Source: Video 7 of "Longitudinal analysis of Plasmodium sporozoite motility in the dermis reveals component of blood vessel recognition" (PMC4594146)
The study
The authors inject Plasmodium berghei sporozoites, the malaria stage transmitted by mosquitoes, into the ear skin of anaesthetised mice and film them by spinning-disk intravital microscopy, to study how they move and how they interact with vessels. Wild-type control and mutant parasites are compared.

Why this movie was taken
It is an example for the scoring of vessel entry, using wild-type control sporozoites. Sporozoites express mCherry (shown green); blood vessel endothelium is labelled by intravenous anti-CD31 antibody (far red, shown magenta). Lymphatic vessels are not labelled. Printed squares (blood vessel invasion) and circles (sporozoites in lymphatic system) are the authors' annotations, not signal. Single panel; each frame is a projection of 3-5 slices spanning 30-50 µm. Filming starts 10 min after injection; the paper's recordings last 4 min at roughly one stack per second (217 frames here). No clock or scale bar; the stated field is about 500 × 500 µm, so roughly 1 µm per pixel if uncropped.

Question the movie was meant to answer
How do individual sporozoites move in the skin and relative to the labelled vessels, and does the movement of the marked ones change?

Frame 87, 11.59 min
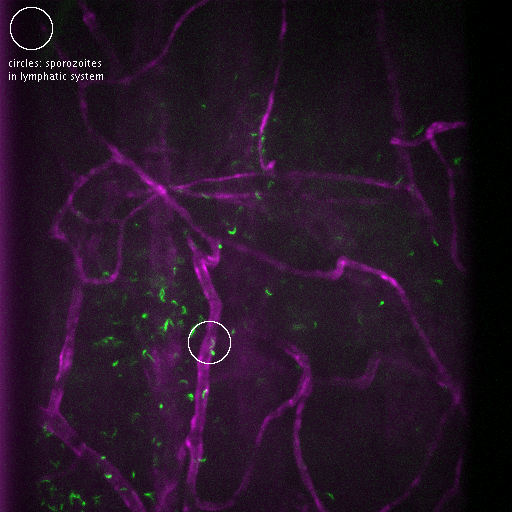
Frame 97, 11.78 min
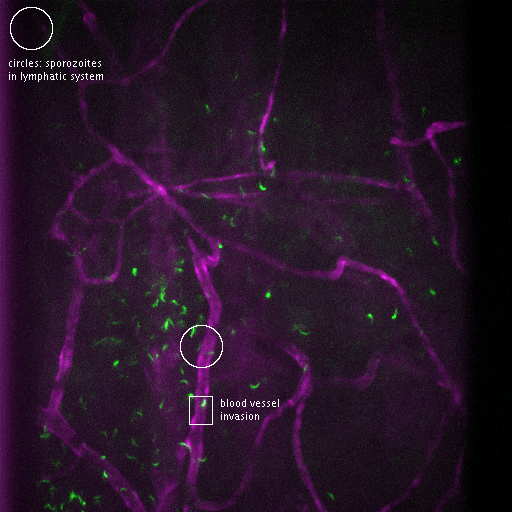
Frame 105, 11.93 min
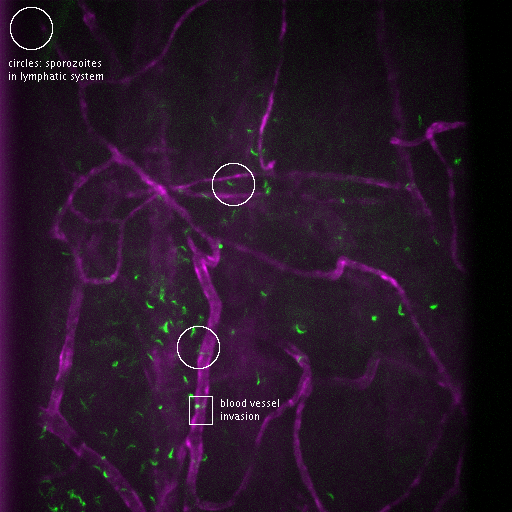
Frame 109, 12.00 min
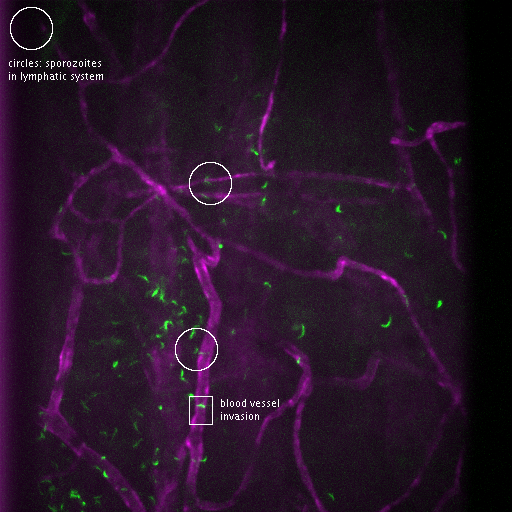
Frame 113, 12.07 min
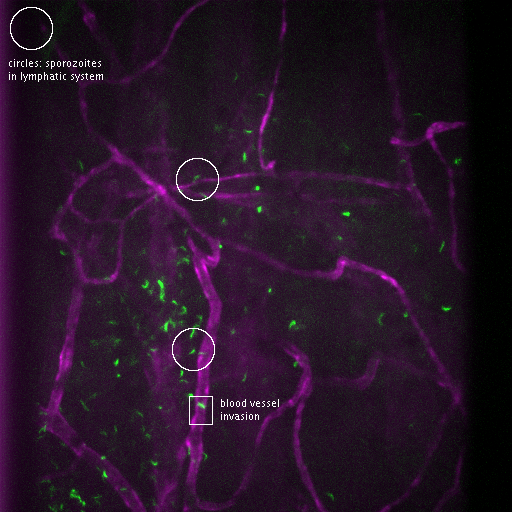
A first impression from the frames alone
An unboxed parasite repeats the boxed entrant's sequence (crosswise, bright dot, lengthwise) but then stays parked along the vessel axis instead of being swept away. Seen: from about 11.4 min a sporozoite, probably one cell, lies mostly crosswise on one short stretch of the vessel. It appears at the far edge around 12.78-12.85 min, crosswise again at 13.07 min, as a bright dot at the near edge at 13.19 min, and lengthwise from 13.30 min to the end without visible advance. The boxed parasite went from crosswise (12.56 min) to dot (12.61 min) to lengthwise (12.72 min) before accelerating. Inference: the ordered change may mark wall crossing. This cell could be an unscored entrant adhering inside the lumen or lodged in or under the endothelium. Scoring only by sudden loss would miss such cells and undercount entry. Simple arrest on the outer wall remains possible.

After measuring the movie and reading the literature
Parasite circles a vessel twice, then stops
One malaria parasite that seemed to repeat the steps of blood-vessel entry had in fact been sweeping back and forth across the vessel, most likely circling its wall, before it turned along the vessel and stopped, so those steps do not show that it got inside.

What could not be tested comes first. The file is a projection, so which side of the vessel wall the parasite is on cannot be seen. The paper's stacks had 3-5 slices over 30-50 um, about as coarse as this vessel is wide, so even they may not settle it.

The parasite is real and it does park. Followed frame by frame, though, its crosswise, dot and lengthwise states are the end of a longer movement. From about frame 70 it crosses the same short level of the vessel four times, right, left, right, left, with a dot at the edge after each crossing. All four dots lie within 3 px of a CD31 edge, three within 1 px. The simplest reading is a curved cell circling a tube: crosswise on the face, end-on at the edge. The dot is then a cell pointing along the line of sight. The first return pass is clearly dimmer, as a far-side pass should be. The second return pass is dim only at first and then bright, so a full second circle is less certain.

The cell then turns along the vessel, moves about 9 px and stops. From frame 190 it moves less than 1 px, with no stage drift. It rests 3-4 px inside the left edge, slightly further in than any earlier edge position. That fits partial entry a little better than a pure edge position, but 1-3 px in a projection is not proof. A lengthwise cell, probably the same one, had also been nearly still at this edge around frames 58-66 and then moved on.

As a sign of entry the sequence does poorly. I counted five: four in this movie from three cells and one in the CSdeltaN movie. One was followed at once by loss into the flow, the boxed cell's last. The same boxed cell made the sequence about 100 frames earlier and went on gliding. A third cell made it and glided away. Video 2 gave none. The automatic search missed the boxed cell's last sequence, so counts are minimums, and no rate should be drawn from them.

The source paper already reports that sporozoites circle extensively around vessels and stay on them without entering, and shows such tracks. Its supplement on entry gives only population rates. Formaglio 2023 describes repeated slow probing of a vessel and, in a minority of entries, short movement inside before being carried off. What is left as new is one cell's stop, of unknown cause and location. The idea that entry is undercounted is not supported by this movie, and not excluded.

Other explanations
1. In or under the endothelium or a pericyte sheath (about 20%). For: turn, stop, and 3-4 px inside the edge beside a bright CD31 patch. Against: no depth; the patch also shows in the time-median CD31 image; earlier near-still lengthwise state followed by more gliding.
2. Adhering in the lumen after entry (about 12%). For: as above, body parallel to the vessel axis. Against: no displacement for about 40 frames, whereas the boxed cell left within about 3 frames of moving off.
3. Circling inside the lumen throughout (about 3%). Inner and outer wall cannot be separated in projection; it would have to resist flow for over 2 min.
4. Back-and-forth movement on the near face instead of full circles (about 15%). For: the last left-going pass is bright in its second half. Against: the first left-going pass is clearly dim.
5. More than one cell (about 10% for f66-217, more earlier).
6. Artefact of annotation or drift (below 3%): drift 0.05 px or less; parked after annotations end.

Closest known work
PMC4594146 (source, opened): reports the same circling and parallel gliding on vessels without entry; this cell's final stop is not described.
PMC10205706 (Formaglio 2023, opened in passages): repeated low-motility stretches on one vessel, circular motion around vessels, non-invaders returning to tissue; in the minority of entries (those outside the 88%) sporozoites moved under 15 um inside the vessel before being carried away. No orientation sequence.
PMC8033530 (Hopp 2021, opened in passages): two other species also circle vessels.
Left as new: only one cell's roughly 40-frame lengthwise stop after circling, with unknown side of the wall.

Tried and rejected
Circle-removal in checks failed (wrong start position); those tracks discarded, fixed in a check. Drift test in a check invalid; repeated with a positive control in a check. Count of stopped cells: 7 of 23 off-vessel tracks and 0 of 2 on-vessel tracks stayed within 3 px over f190-217, but this test did not flag the target itself (probably because another object merges with it at f206), so the on-vessel zero counts for nothing and I cannot say how common stopping on vessels is. Sequence as entry marker: rejected on the counts given. Inward position as proof of entry: rejected, since it is 1-3 px in a projection.

